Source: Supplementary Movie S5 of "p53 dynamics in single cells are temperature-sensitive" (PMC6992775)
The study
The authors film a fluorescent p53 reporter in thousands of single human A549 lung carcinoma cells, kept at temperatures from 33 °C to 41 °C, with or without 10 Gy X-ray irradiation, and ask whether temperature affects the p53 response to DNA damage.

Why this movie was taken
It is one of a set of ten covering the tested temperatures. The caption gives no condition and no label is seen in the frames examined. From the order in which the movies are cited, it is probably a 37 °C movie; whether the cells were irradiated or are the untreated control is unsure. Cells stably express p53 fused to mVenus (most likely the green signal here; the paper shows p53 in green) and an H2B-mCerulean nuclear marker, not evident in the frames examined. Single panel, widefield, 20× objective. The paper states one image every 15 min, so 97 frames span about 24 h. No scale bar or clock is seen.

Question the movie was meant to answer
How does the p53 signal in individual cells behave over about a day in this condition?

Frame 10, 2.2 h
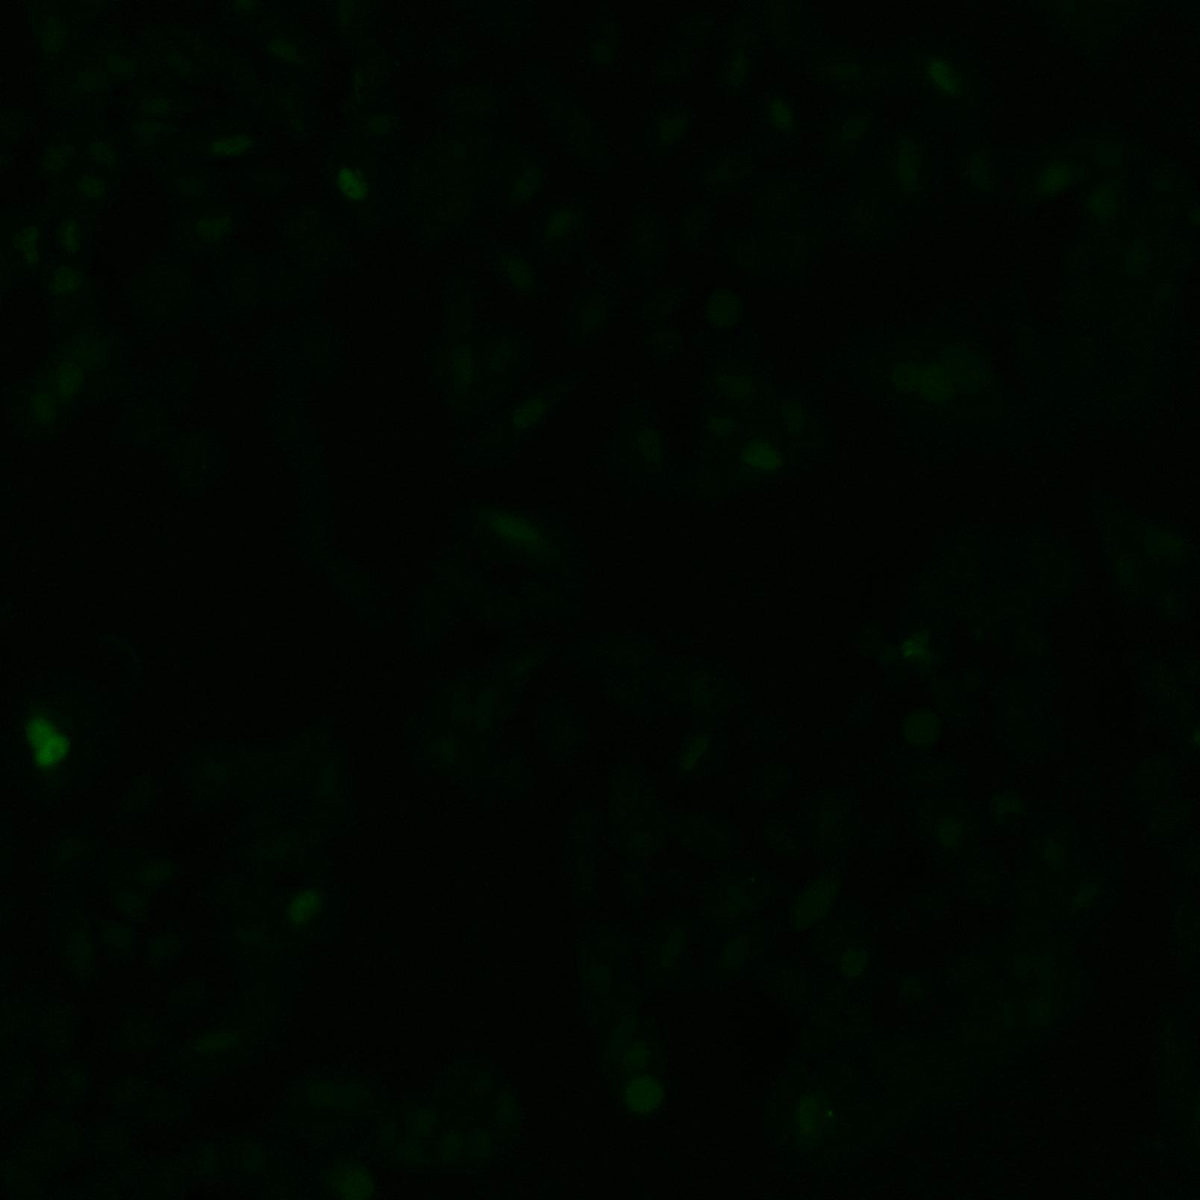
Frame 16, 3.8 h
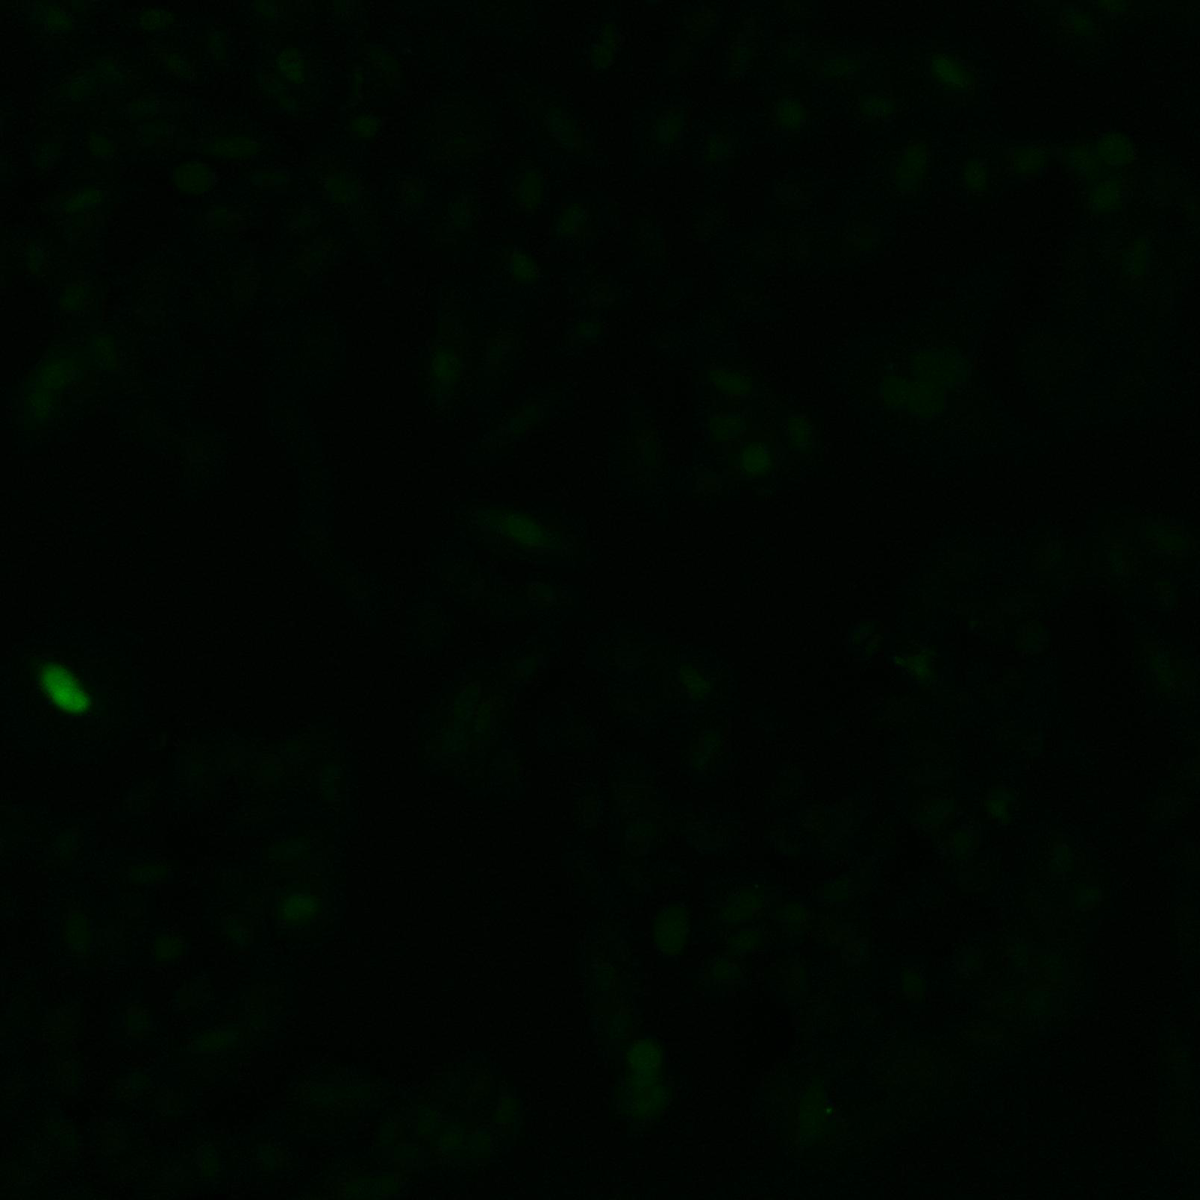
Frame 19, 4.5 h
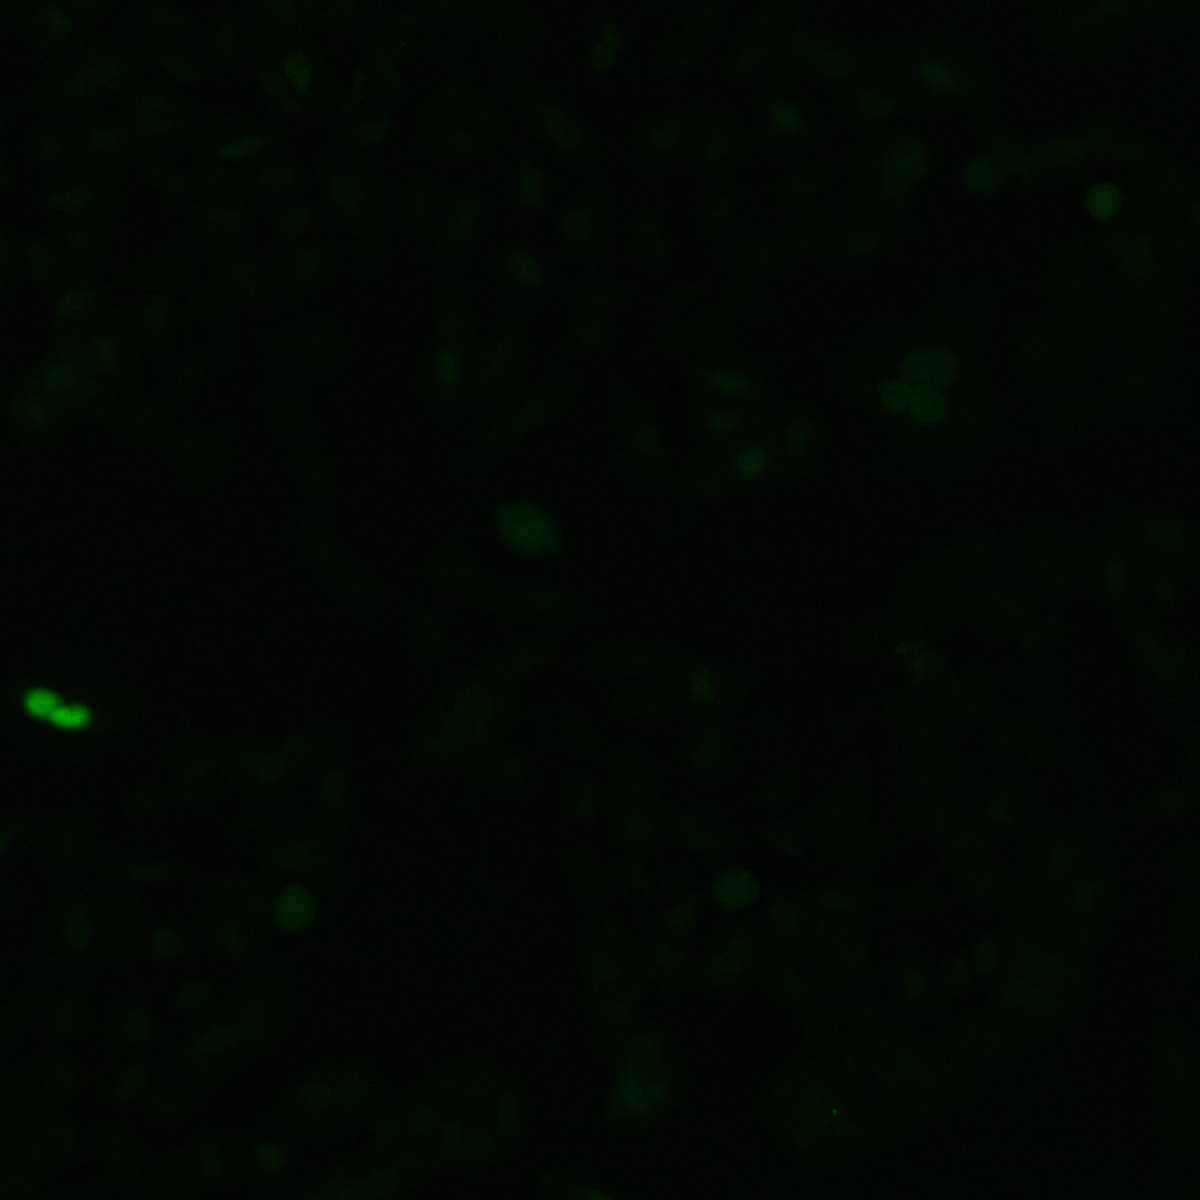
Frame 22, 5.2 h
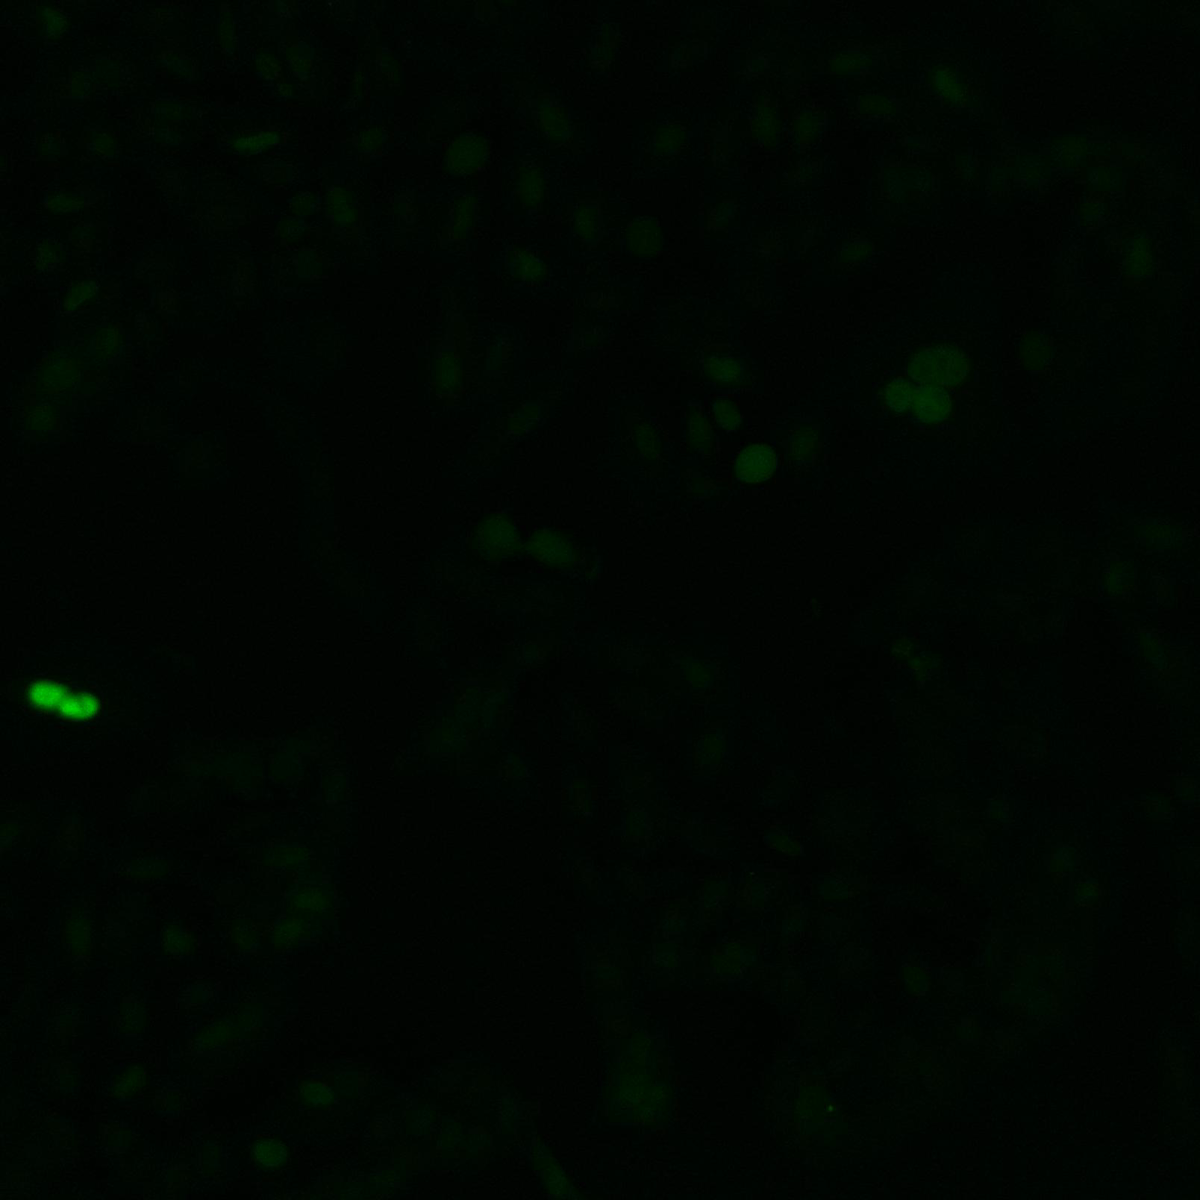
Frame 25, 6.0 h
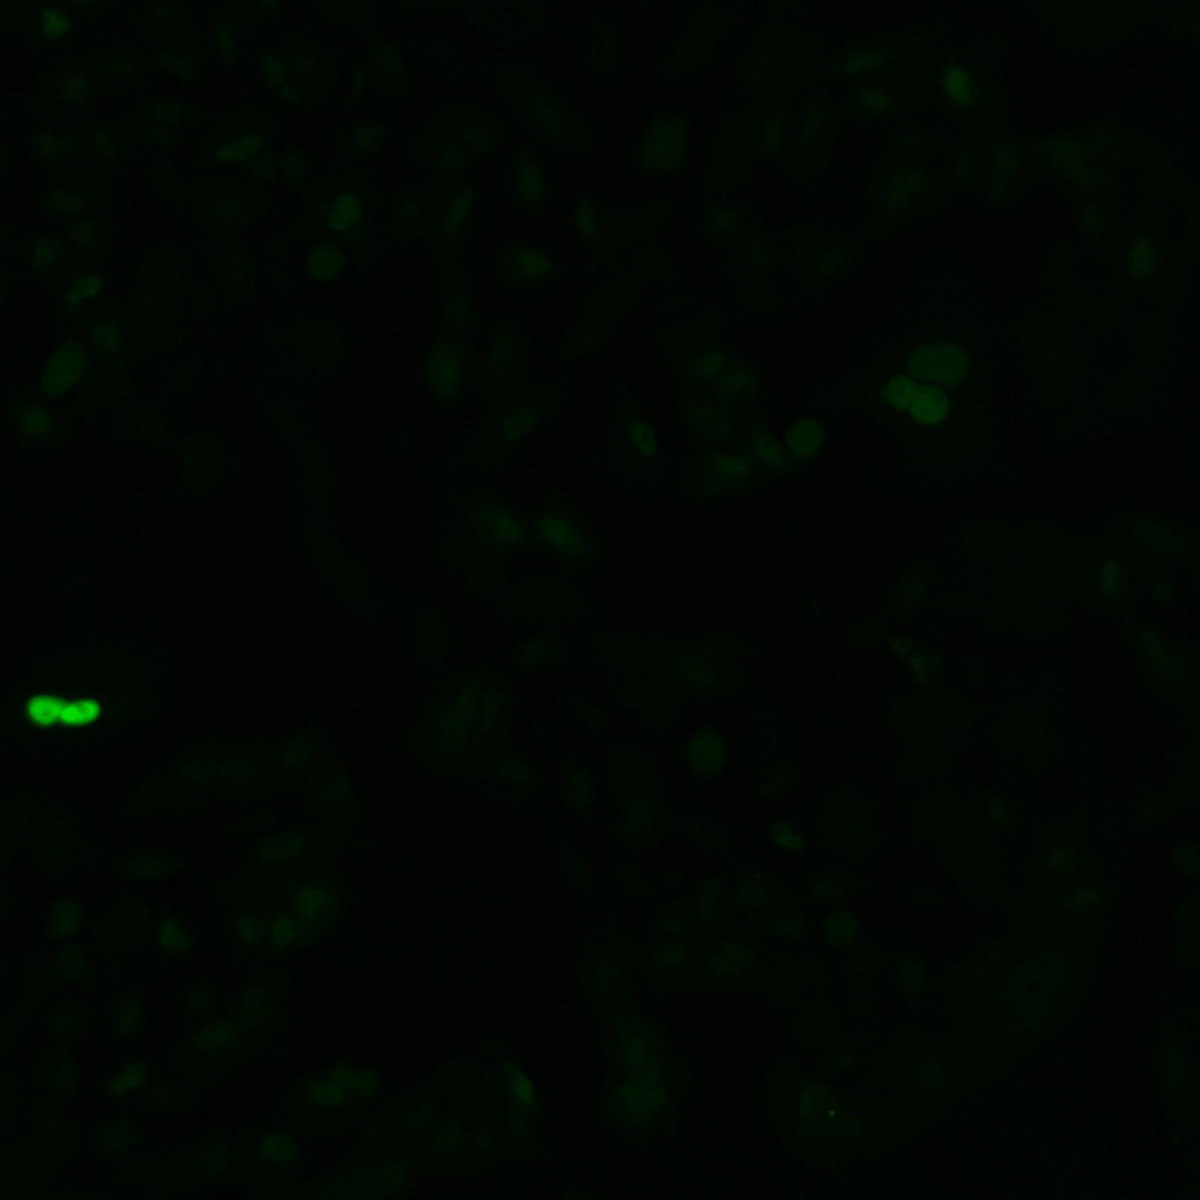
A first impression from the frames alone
Several nuclei in one cytoplasm pulse p53 repeatedly and in step. Frames show the nuclei of this cell bright near 1.2 h, almost lost at 3.2 h, bright again from 4.5 h, dim at 15.8-16.2 h and recovered by 17.5-18.8 h. The notes place peaks near 1.5, 5.8, 9.8, 13.5 and 18.8 h. Inference: the feedback runs at whole-cell level, so separate nuclei share one oscillator, and something keeps re-triggering it for a day without added damage. Amplitude varies: the lows after the second and third peaks are shallow, those after the first and fourth are deep. Nuclear tilt, overlap or focus may exaggerate single peaks.

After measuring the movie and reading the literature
Three nuclei in one cell pulse p53 together
In one human cancer cell with three nuclei, the stress protein p53 rose and fell nearly in step in all three every four to five hours for a day, in what appear to be unirradiated cells, but this held all day in only two of the four multinucleate cells measured.

The tests that would settle the cause (a nuclear marker, a membrane label, 53BP1 or Mdm2 reporters) cannot be run on these green-only movies. What follows is timing and brightness in four cells chosen by eye.

In movie S5, apparently unirradiated because it lacks the early wave seen in S6 and its cells divide, one isolated cell has three nuclei inside a single faint cytoplasmic outline all day. I fitted each nucleus in every frame. p53 peaks near 1.5, 5.5, 9.5, 13.5-14 and 18.5-19 h; one nucleus has only a shoulder at 5.5 h. The spacing resembles that after irradiation in the paper. Rates of change correlate at 0.87-0.94 in all three nucleus pairs, and none of 5000 phase-randomised series per pair matched that. Neighbouring nuclei elsewhere have a median of 0.12, and 0 of 29 pairs exceed 0.8, though by a slightly different measure. Area, background and frame brightness do not follow the pulses, and glow is short-ranged. The observation is real.

'One shared oscillator' is only partly supported. Of four multinucleate cells measured, two stay in step all day: this one and a binucleate cell in S1, with four matched pulses and r 0.93. Two do not: S1a (r 0.05, weak fit) and S7a, matched to 11 h, then r 0.45 over the day. So this is not shown to be a general property.

Nuclei sometimes part when p53 falls. Half-times differ by over 0.5 h in 4 of 8 falls, but also in 2 of 8 rises, so a rule that pulses start together and end separately is not established. In S5 the upper nucleus is far deeper at 16 h but slightly shallower than the others in the fifth fall.

My explanation, inferred and untested: p53 and its inhibitors are made in one cytoplasm, which coordinates nuclei, while local damage or import adds differences. Uncoupled nuclei started together remain possible. The trigger may be damage from failed division; induced multinucleate cells keep 53BP1 damage bodies and build p21 unevenly among nuclei, the nearest work I opened. It has no p53 pulses.

The source paper treats nuclei as cells, and nothing on multinucleate cells appeared in the passages and figures examined; Figure 4 and most supplementary pages were not viewed. Spontaneous p53 pulses are already known. Ten searches found no comparison of p53 phase among nuclei of one cell, but the key 2010 paper was not available.

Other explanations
1. Separate touching cells, by chance or as sisters: against, one outline for 24 h and neighbour median r 0.12, 0 of 29 above 0.8; sister pairs were not tested separately and there is no membrane label. About 0.1.
2. Focus, tilt or lamp: against, areas and background steady and other cells do not follow; spacing matches p53 pulses in the paper. About 0.05 for the pulses; about 0.25 for U's deep 16 h trough, untestable without H2B.
3. Glow between nuclei makes the synchrony: against, glow reaches background by about 34 px and neighbours were excluded from cores. Below 0.05.
4. Uncoupled nuclear oscillators started together: for, late divergence in S1b, S1a and S7a; against, phase held over five pulses in S5 and four in S1b. About 0.2.
5. The movie is irradiated: against, no early field-wide wave as in S6, and cells divide, matching the paper's control medians. The file carries no label. About 0.03.

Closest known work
Nearest opened: PMC8035210. Multinucleate RPE1 cells after CENP-E inhibition keep 53BP1 damage bodies, arrest, and build p21 at different rates in compartments of one cell (n = 3 cells). Same: unequal nuclear stress signal in one multinucleate cell. Differs: p21 rising steadily, induced multinucleation, no p53 pulses or phase. Left as new: p53 pulses compared between nuclei of one cell over a day.
PMC3906995 (opened in part): p53 pulses after breaks in A549 and others; cites spontaneous p53 pulses in proliferating cells (Loewer 2010, PMC3003696, not available). Nothing on several nuclei in the passages read.
PMC3218058 (abstract only): model of spontaneous p53 pulses.
PMC5287111 (abstract only): extra centrosomes after failed cytokinesis activate p53 through the PIDDosome.
PMC8360590 (abstract only): model of circadian clocks among nuclei in a fungus.
PMC11965341 (abstract only): p53 phase resetting by pulsed stimuli, between cells.

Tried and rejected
Lamp and frame artefacts, area changes, glow and chance synchrony were tested and do not explain the S5 pulses. The automatic tracker broke the three nuclei into shorter tracks, so fits were used for them and the tracker only as control. S1a's lower-nucleus fit is unreliable before 5 h and after 19 h (a third dim nucleus is taken in), so its r of 0.05 and its fall lag of 3.5 h are both weak. In S7a the left nucleus may be two overlapping ones. The phase-randomised null was run only for S5. The bright left pair in S5 and the clusters in S3 and S6 were seen but not measured. The cells were chosen by eye. My first draft's rule 'on together, off individually' was narrowed after counting.

